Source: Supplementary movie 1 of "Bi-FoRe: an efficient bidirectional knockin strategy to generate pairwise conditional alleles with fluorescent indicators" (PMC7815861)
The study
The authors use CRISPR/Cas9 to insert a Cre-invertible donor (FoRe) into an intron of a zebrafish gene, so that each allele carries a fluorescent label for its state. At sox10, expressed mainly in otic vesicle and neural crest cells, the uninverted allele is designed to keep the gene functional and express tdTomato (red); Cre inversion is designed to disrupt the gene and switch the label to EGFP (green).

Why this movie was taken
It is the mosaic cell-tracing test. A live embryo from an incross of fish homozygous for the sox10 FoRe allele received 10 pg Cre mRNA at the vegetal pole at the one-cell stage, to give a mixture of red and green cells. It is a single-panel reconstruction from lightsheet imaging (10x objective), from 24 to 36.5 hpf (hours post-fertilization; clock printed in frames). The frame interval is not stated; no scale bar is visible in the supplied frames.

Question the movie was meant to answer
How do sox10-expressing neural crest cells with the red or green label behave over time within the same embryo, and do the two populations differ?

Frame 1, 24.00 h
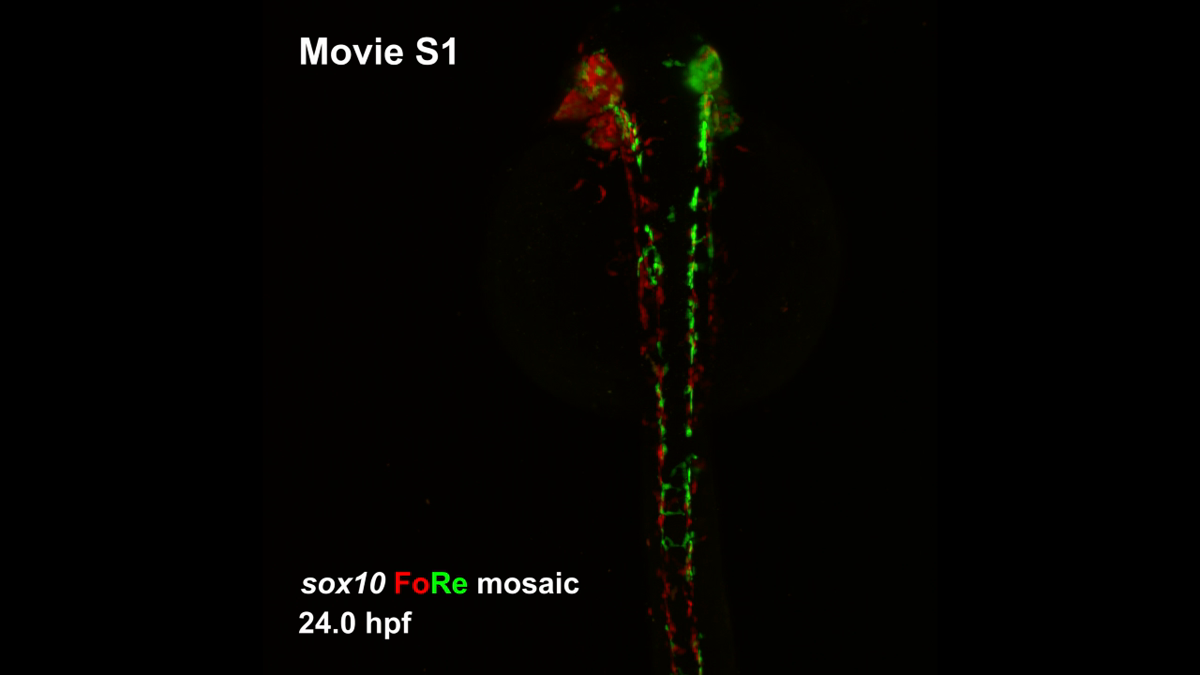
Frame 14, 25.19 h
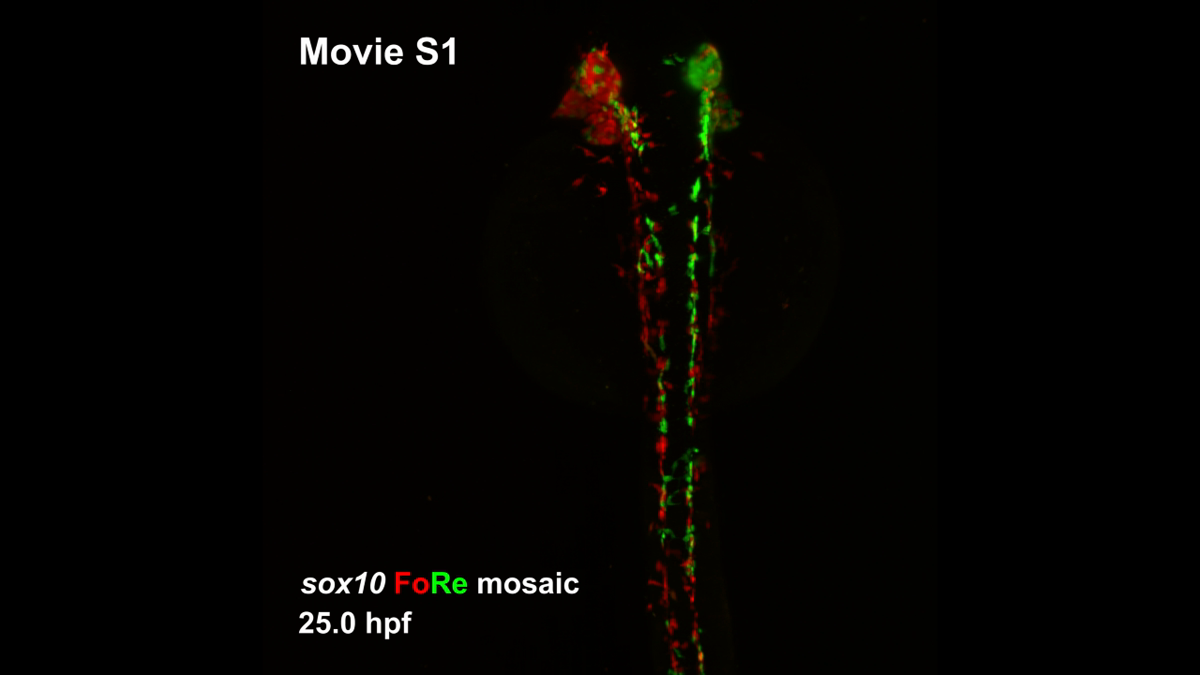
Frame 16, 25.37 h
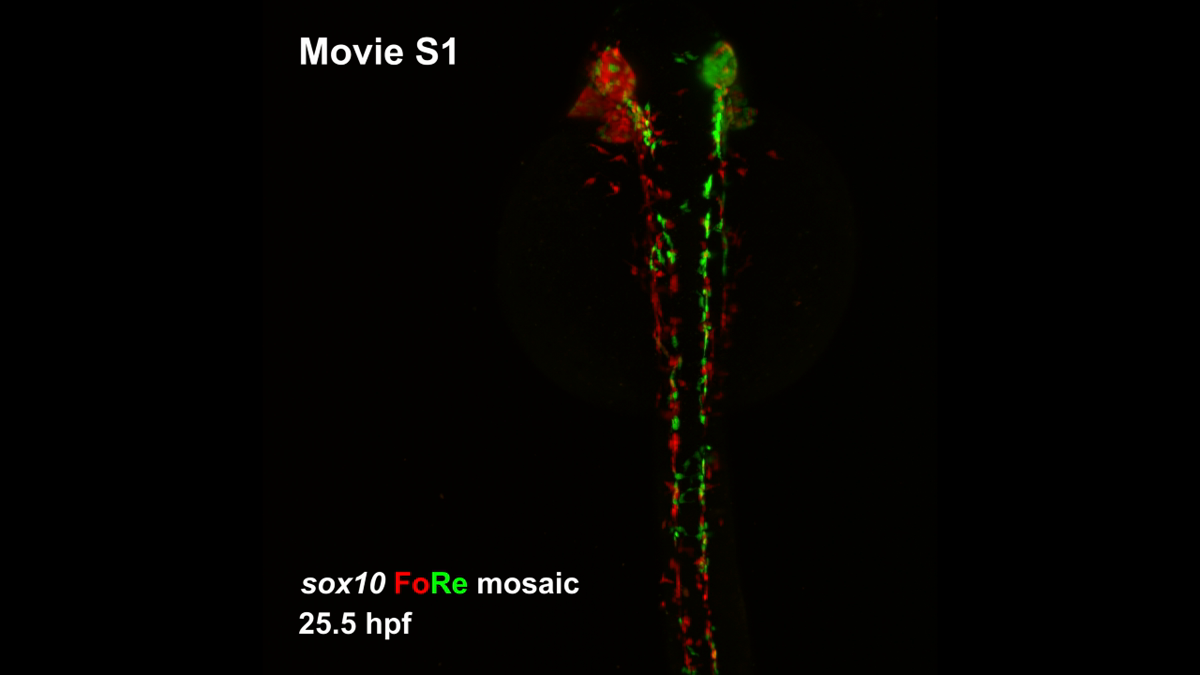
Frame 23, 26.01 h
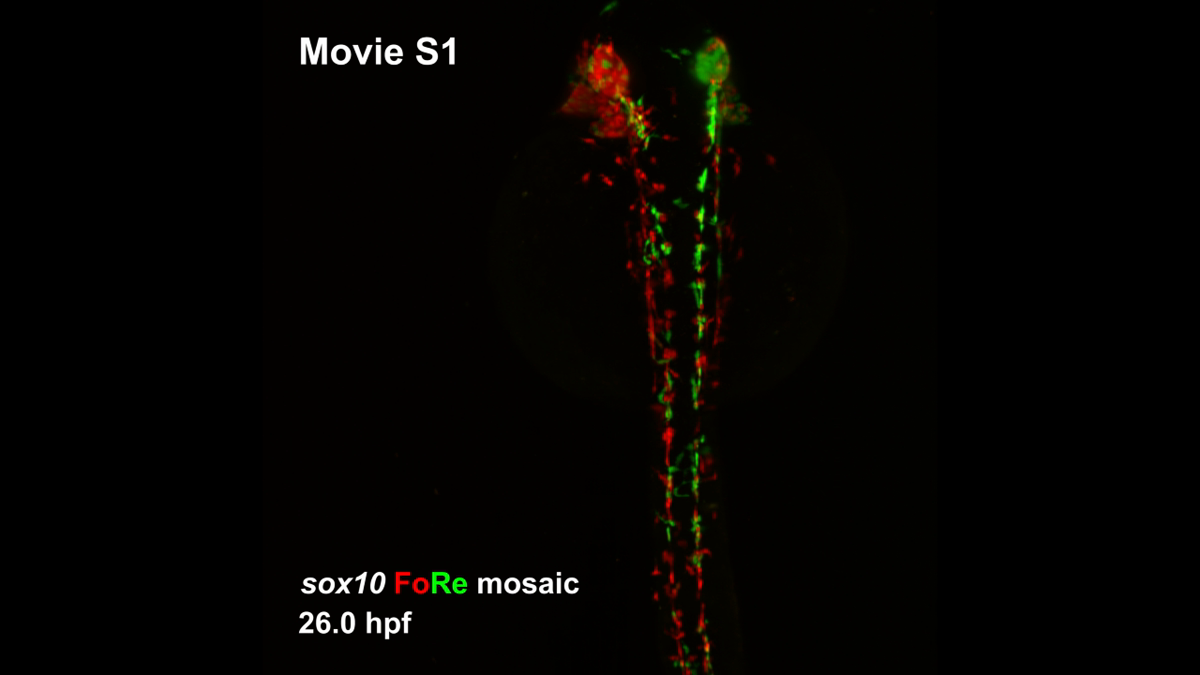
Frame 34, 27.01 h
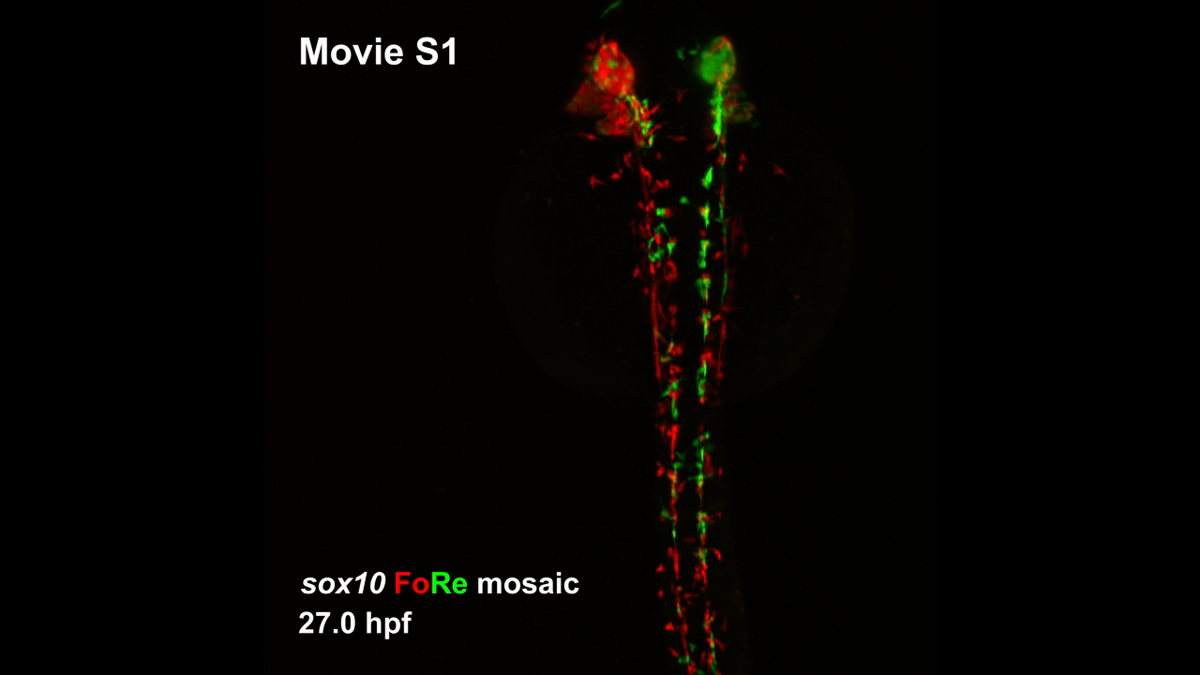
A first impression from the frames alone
Sideways dispersal is almost wholly tdTomato, even on the flank whose medial strand is mostly EGFP. Seen: on the EGFP-rich side the medial strand is dominated by EGFP, yet the branched and spindle cells that leave toward the yolk carry tdTomato. Chance labelling of that side would predict many EGFP outliers. This within-side mismatch is stronger evidence than the whole-embryo count. Inference: cells with an intact allele selectively enter the lateral route, or disrupted cells are not specified as pigment precursors. The bias already exists in frame 1, so its origin was missed.

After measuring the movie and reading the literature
Cells leaving sideways are red; paper says so
In one zebrafish embryo mixing cells with working (red) and disrupted (green) sox10, none of the 21 tracked objects beside the mostly green side of the trunk was green, which matches what the authors already reported; however, one green cell track does run far tailward along the trunk's edge.

First, what could not be tested: there is one embryo, no mosaic with a harmless inversion, no depth data, no frames before 24 hpf and no genotype of single cells. The cause is therefore inferred.

The pattern itself is real. Beside the right flank, where the medial strand is mostly EGFP (0.61 of signal, 0.72 in frame 1), 21 of 21 tracked objects beyond the outer tract were red; on the left 27 of 28 were red and one was mixed. Farther out, 13 of 13 and 21 of 21 were red. Tracking can split one cell, and at most 8 and 12 objects were present together, so the independent number is small. Real EGFP patches pasted on the yolk were found in 28 of 29 cases at quarter brightness, falling to 16 of 29 at a tenth. Chance is unlikely at the right-side labelling rate (7 of 7, p=0.0014) but borderline at the left-side rate (p=0.055), and clonal labelling would weaken both.

The likely reason is loss of sox10 function in the green cells, which then stay in or near the premigratory strand. The allele checks in Fig. 1C, S3 and Fig. 3 support loss of function, and whole sox10 mutants are reported to trap crest cells dorsally. The green reporter can be on in dispersed head crest of one-copy carriers, so it is not simply silent there. Failed specification and failed route entry cannot be separated. The medial green share is also inflated because red cells have already left.

This is the paper's own result. Its text says tdTomato-only cells reach both sides while EGFP-only cells mostly stay near the midline and are defective for lateral migration; Fig. 1D marks red cells on both flanks. Only the per-side measurement is added.

One thing does not fit the legend's 'all'. One EGFP trace, perhaps one or two cells, moves about 300 px tailward in the right outer tract. Left-side EGFP tract bodies barely move. Its red level often matches medial green cells, but red exceeds green in some frames where it passes red cells. It might be a lateral-line Schwann-cell precursor; sox10 is reported to be needed for those. An EGFP-only mutant in Fig. 3F shows a green trunk line compatible with this. A remaining intact allele, residual Sox10 or another cell type is at least as likely, so I give the novel reading 0.22.

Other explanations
1. Clonal or regional Cre labelling, with few founders of the dispersing cells. For: patchy labelling, left-right otic difference, few simultaneous cells, p as weak as 0.055 on left-share odds. Against: both flanks all or nearly all red. Probability 0.10.
2. EGFP too dim or deep to see over the yolk. For: recovery falls to 21/29 at 15% and 16/29 at 10%. Against: 28/29 at 25%. Probability 0.03.
3. Inverted reporter shuts off or red persists in dispersing cells. Against: EGFP in dispersed head crest of one-copy Cre-injected carriers (head rather than trunk). Probability 0.02.
4. Red cells leave and green stay, so the medial share overstates the starting EGFP fraction. Very likely contributes to effect size; not a separate cause.

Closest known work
Nearest: PMC7815861 (source, opened), same embryo and same claim; what is left is only the per-side measurement and the tract exception.
PMC2265441 (opened at passages): sox10-mutant crest largely fails to migrate, ltk+ cells trapped premigratory; whole mutants rather than mosaic.
PMC7806166, PMC6191144 (opened at passages): sox10-mutant crest not specified and does not enter migration pathways; tfec+ cells trapped; whole mutants.
PMC3957165 (opened at passages): sox10 mutants lack lateral-line Schwann cells, and sox10 acts cell-autonomously in their migration (citing Grant 2005); the EGFP tract trace seems to conflict with this.
PMC3170370 (opened at passages): colourless loses pigment cells and glia.
Kelsh & Eisen 2000, Dutton 2001 and Grant 2005 known only through these citations.

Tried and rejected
Automatic outer-tract fit: false green outliers, replaced by anchors. First tracking run: no output, rerun as a check. Dim EGFP: rejected down to about 25% brightness only. Axon filling for the tract trace: discrete bodies with gaps argue for cells but do not exclude it. Heterozygosity of the tract cells: R/G medians 0.23-0.35 resemble medial EGFP cells 0.24-0.29, but in several frames red equals or exceeds green along the trace (e.g. f97 G51/R66, f103 48/72, f115 49/86), where it passes red cells; so an intact allele is not ruled out.

